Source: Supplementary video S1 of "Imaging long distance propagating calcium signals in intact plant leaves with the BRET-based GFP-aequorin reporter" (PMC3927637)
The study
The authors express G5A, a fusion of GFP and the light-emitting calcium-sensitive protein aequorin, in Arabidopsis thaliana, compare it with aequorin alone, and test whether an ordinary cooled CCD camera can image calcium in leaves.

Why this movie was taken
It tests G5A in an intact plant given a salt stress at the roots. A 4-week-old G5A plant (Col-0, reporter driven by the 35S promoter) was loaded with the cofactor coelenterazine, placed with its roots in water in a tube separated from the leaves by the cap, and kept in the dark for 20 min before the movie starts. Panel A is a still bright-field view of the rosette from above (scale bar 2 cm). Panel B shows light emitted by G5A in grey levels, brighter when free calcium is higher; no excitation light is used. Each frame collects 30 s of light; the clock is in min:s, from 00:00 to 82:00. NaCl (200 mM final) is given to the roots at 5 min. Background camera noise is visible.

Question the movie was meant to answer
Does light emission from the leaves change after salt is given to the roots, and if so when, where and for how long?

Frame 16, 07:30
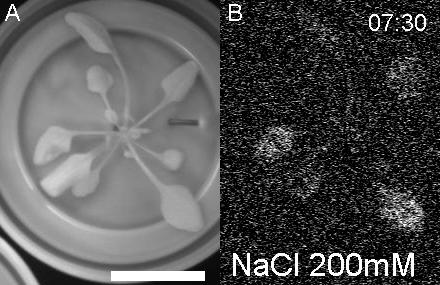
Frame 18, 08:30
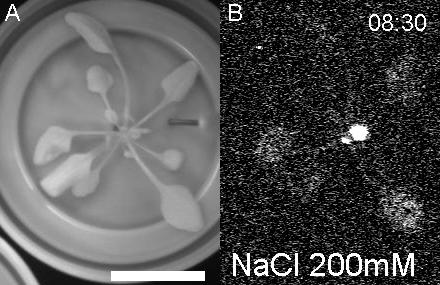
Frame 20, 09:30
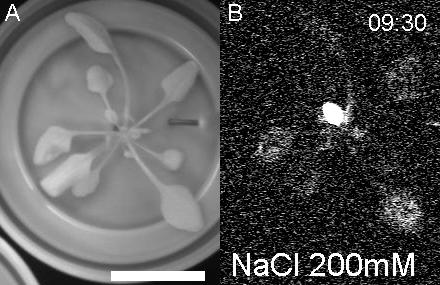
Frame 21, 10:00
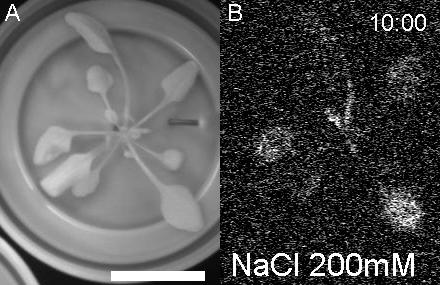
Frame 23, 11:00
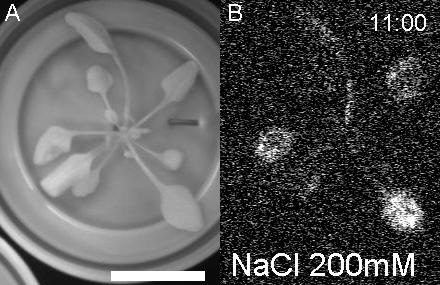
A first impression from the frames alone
The youngest leaves miss the first wave, then fire one after another about three minutes later with the most compact, intense light of the movie. Seen: at 05:30-06:00 petioles light around a dark rosette centre. The young cluster then saturates at 08:30-09:00. The tiny leaf shows a faint patch at 09:00, saturates at 09:30 and collapses by 10:00. Each pulse lasts roughly a minute and matches a leaf position. Being nearest the stem, these leaves should respond first if distance alone set the timing. Inference: immature vascular or symplastic connections, a higher threshold, or a separate slower signal could delay them. All-or-none excitation is possible.

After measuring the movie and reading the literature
Youngest leaves flash minutes after the older ones
When salt reaches the roots, calcium light runs up the older leaves within a minute or so, but two young leaf positions at the centre give a single bright flash only about three to four minutes later; the authors had already reported this.

The controls that would settle the cause are missing: no water or sorbitol at the roots, no ablation, no fast sensor. Only timing and place can be judged here.

Those hold up. Within 30-60 s of salt the petioles of mature leaves glow and light runs into the blades; the plant then dims. At 3.5-4.5 min 2 of 2 young-leaf positions at the centre flash. The left tiny leaf stays within noise through the first wave (at most 40 against 34.8 +/- 3.7), then reaches 246 for one frame; the right cluster reaches 223-247 for two. Neither shows a sustained later rise. The spots lie on real leaves about 7 mm apart. Early light near the right cluster belongs to the adjacent petiole. The claim of greatest intensity cannot be tested, because the display is clipped.

In the second intact plant 2 of 2 scored inner leaves also give one pulse, peaking 3.5 min after salt. That plant speaks against a special rule for young leaves, however: its centre lights only at 07:00, the inner leaves follow within a minute, and some larger leaves are just as late. In the main movie a small older blade and the tip of the long leaf also lack an early rise.

Distance alone therefore does not set the timing, but nothing here separates slow conduction from a second signal, and all-or-none firing is untestable. A second signal is slightly suggested in the first plant: the centre falls to baseline, then relights with the young leaves, and petiole bases follow. Mature blades begin their slow second rise after the young pulses start in 10 of 13 cases over two plants; the other three rise much later or not at all. Detached mature leaves show successive waves with no young leaf present, so young leaves are not needed to start a second wave. Salt reaching the crown directly is not excluded, and saturated outer patches in the second plant within 30 s make direct contact a fair worry.

The main observation is in the source paper. Its Results state it, Figure 6A marks both leaves with arrows, Figure 6B marks the peak, Table 1 lists latencies of 210 and 240 s with 60 s durations, and the video legend repeats it. Its velocities are lowest in these leaves. After root wounding, young and old leaves respond together at about 20 s, so the lag is not general. What I did not find in print is only the coincidence with the second episode at the centre, a weak lead.

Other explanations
1) Slow conduction of the first signal into young leaves, immature xylem or symplast (about 35%). FOR: the authors' mean velocities are lowest in the two young leaves, 0.06 and 0.10 mm/s against 0.11-0.29; Movie 2 order. AGAINST: centre at baseline between the two episodes in Movie 1. 2) Higher threshold or all-or-none firing (about 10%): untestable, peaks clipped and frames 30 s. 3) One young leaf triggering the other (about 5%): AGAINST, centre and petioles light at the same time, and both inner leaves in Movie 2 peak in the same frame. 4) Late salt contact at the crown, by wicking through the cap hole (about 10%): FOR, outer blade patches in Movie 2 saturate in the first 30 s without a lit petiole, so direct contact cannot be dismissed in this set-up; AGAINST, remote syringe at root level. 5) Glare or exhausted reporter (about 5%): AGAINST, petiole light outlasts the spots; one Movie 2 inner leaf stays above its pre-salt level afterwards. Injection or handling as the cause: unresolved, no control movie.

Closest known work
PMC3927637 (source, opened): the same observation in the same leaves at the same times; left over is only the timing relative to the start of the second rise. PMC12411437 (opened, passages): GCaMP3 after root wounding; young and older leaves both respond at about 20 s and peak at 40-50 s. Same: root-to-leaf calcium split by leaf age. Differs: wounding, no minutes-long lag. PMC10816847 (opened, passages): potato, root NaCl gives a calcium wave, sorbitol a weak one, stem width changes at 3-5 min. Same: salt-induced root-to-shoot wave. Differs: no young-leaf calcium timing in the passages read. PMC4344247: abstract in search only, not opened.

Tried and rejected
Early response of the right young cluster: rejected, adjacent petiole. Repeated or spliced frames: none. Glare as cause of petiole relighting: rejected. Ranking brightness: abandoned, clipped. My first reading that one Movie 2 blade began its second rise at frame 16: corrected, that is its late first transient; its second rise begins at frame 19. Outward-moving second front: not clean, since the far upper petiole passes threshold only at frame 37. Young leaves as the source of the second wave: against it, detached leaves show second waves alone. Six literature searches found no other report of this lag after root salt.

